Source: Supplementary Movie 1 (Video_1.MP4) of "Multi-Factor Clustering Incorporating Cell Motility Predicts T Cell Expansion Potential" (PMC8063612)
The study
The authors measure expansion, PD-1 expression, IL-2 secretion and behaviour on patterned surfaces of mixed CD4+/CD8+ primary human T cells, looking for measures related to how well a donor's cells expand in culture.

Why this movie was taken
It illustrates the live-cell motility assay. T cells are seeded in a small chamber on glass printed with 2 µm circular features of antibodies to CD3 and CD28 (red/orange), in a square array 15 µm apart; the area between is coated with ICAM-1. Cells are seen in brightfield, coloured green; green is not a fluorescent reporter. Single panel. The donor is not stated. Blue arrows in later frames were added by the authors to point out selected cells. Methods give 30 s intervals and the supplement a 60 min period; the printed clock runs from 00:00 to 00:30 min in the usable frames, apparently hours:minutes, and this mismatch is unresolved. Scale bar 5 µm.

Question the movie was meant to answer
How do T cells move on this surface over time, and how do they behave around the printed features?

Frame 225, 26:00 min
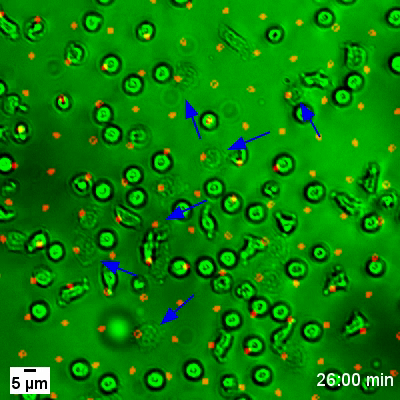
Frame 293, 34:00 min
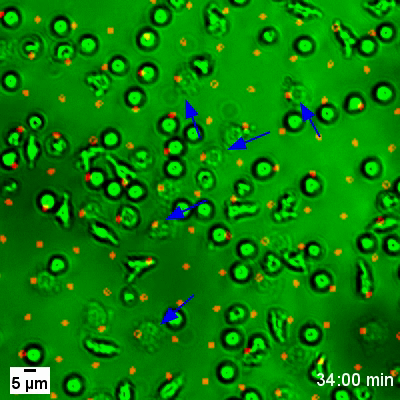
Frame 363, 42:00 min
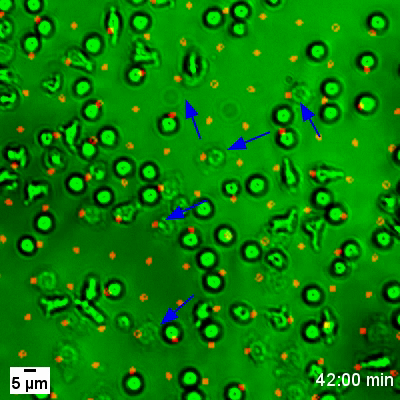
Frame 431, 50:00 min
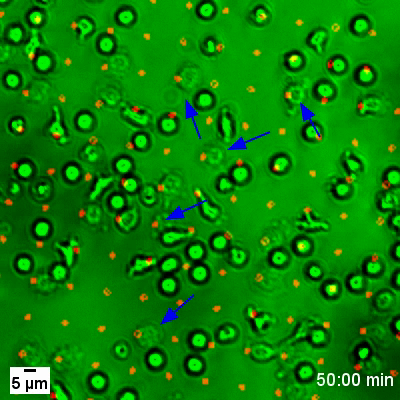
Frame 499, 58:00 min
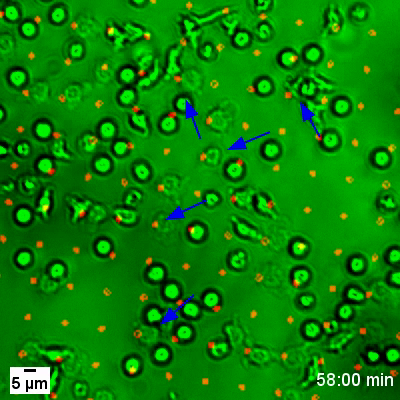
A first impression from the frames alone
Compact lobed T cell stays put midway between features for more than half an hour. In nearly every sampled frame from about 22:30 to the end, a compact, slightly lobed, dark-rimmed cell occupies the same spot to within roughly 3 µm. Its centre is about 7 to 8 µm from each of the two nearest mapped features, and shifting the feature map by the offset seen at the pale sheets would not bring a feature under it. Round cells drift and crawlers pass nearby, and it neither flattens nor crawls. Its arrest lasts about as long as that of the best-held sheets, so long residence here doesn't require visible anti-CD3/CD28 contact. It may reflect firm LFA-1/ICAM-1 adhesion, stray antibody between features, nonspecific sticking, or a dying or non-T cell. It also serves as an internal control for any capture measure based on dwell time. Identity across unsampled frames is inferred.

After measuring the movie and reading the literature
A T cell parks between the antibody dots
One lobed, constantly reshaping cell stays within a few micrometres of a point between antibody dots for the last 38 minutes of the movie, but its edge was near a dot just before it settled, two other cells also park between dots, and the paper's own figures imply that many cells end up unaligned.

What cannot be tested comes first. There is one movie, no second donor, no ICAM-1-only glass, no viability or CD3 label and no same-time antibody image. Why this cell stopped is therefore open; that it stopped, and where, can be measured.

The file holds 122 distinct images over about 61 minutes. In all of them one can follow a lobed cell that enters from the right edge, settles at about 22.5 minutes and stays to the end, in 76 of 76 images without a swap. Its rms excursion is 1.24 um; none of 150 random starts of the same tracker was as steady.

It is off the dots. The mapped ones are 7.3 and 8.5 um away. Eight spread cells picked by eye all lie to the right of their dots by about 4.5 um, far more consistently than random points, so the overlay appears displaced. Correcting for this leaves the nearest dot 7.5 um away (6.9-8.1). The site is ordinary: random points lie a median of 6.2 um from a dot.

The cell reshapes in place. In focus-matched images half a minute apart its lobe pattern correlates 0.31, against 0.74-0.89 for six controls. That speaks against inert debris, but blebbing in a damaged cell could look similar.

Two measurements go against the finding's interpretation. In 5 of 5 images at 19-21 minutes the cell's centre was only 3.4-5.8 um from the upper dot under any offset, close enough for its margin to be near or touching, before it moved 4-5 um and stopped. Arrest without simultaneous visible contact is supported for this one cell; arrest without any prior signal is not. And it is not unique: two round cells also hold position off the corrected dots for about 35 and 28 minutes, though one is only 3.9 um from an uncorrected dot.

The paper counts stops on features and analyses only cells with lamellipodia, so this cell would probably not enter Fig 4. Alignment ranges from 13 to 94% across donors (Figs 2 and 3), so unaligned cells are already implied. The nearest other paper opened, Mayya 2018, scores residence on spots. What remains is a single timed example of an expected minority, useful as a reminder that dwell time alone does not show capture by a dot.

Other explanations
1. Arrest after a dot encounter: it touched the upper dot at 19-21 min, was signalled, and stopped 4-5 um on. About 20%. For: 5 of 5 arrival images put the centre 3.4-5.8 um from that dot under any offset. Against: contact itself is not seen; the cell is clipped; one cell only.
2. Dying, damaged or non-T cell held nonspecifically. About 15%. For: compact, never flattens or crawls; blebbing could also produce changing lobes. Against: the reshaping persists with no visible collapse. Not excluded.
3. Faint stray antibody beneath it. About 8%. For: the red map is a static overlay and cannot show faint antibody. Against: no mark is drawn there. Not excluded.
4. Different cells in turn, or a true dot beneath it. About 2%. Against: the full montage, and 6.9-8.1 um after correction.

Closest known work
Nearest: PMC8063612 (source; opened, passages, all figures, supplement). Same surface; counts unaligned cells at 6 h but does not describe their motion.
PMC5775504 (Mayya 2018; opened, passages): human T cells on printed anti-CD3 spots with ICAM-1 and CCL21; scores residence on spots. The passages read do not quantify off-spot arrest.
PMC3954838 (synapse arrays; opened, passages): anti-CD3/CD28 spots in an ICAM-1 field, with daughter cells staying in the adhesion field. Differs: mouse CD4+ dividing cells.
PMC3428288 (queried for stationary or rounded cells, no match).
PMC5943560, PMC10137042 (LFA-1 reviews; seen in search only).
What is left as new: one timed, tracked example of an unaligned cell, and its near-dot position before arrest. The original 2008 printed-dot paper was not found in the searches and was not read.

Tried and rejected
Cell exchange: rejected by the montage. Map misregistration hiding a dot beneath the cell: rejected under every offset. Tracker steadiness as an artefact: rejected, 0 of 150 random starts. Occupancy run-length map: too unspecific (51% of points occupied; 2.7% matched or exceeded the focal run), unused. Shift-tolerant image correlation: uninformative, 0.60 against 0.57 for blank ground. Ten-minute lobe correlation: not discriminating. Background rings are fixed but may be optical dust, so they do not prove stage stability. The small left-edge object (x 10, y 186) was not counted as a cell; its tracker wandered.

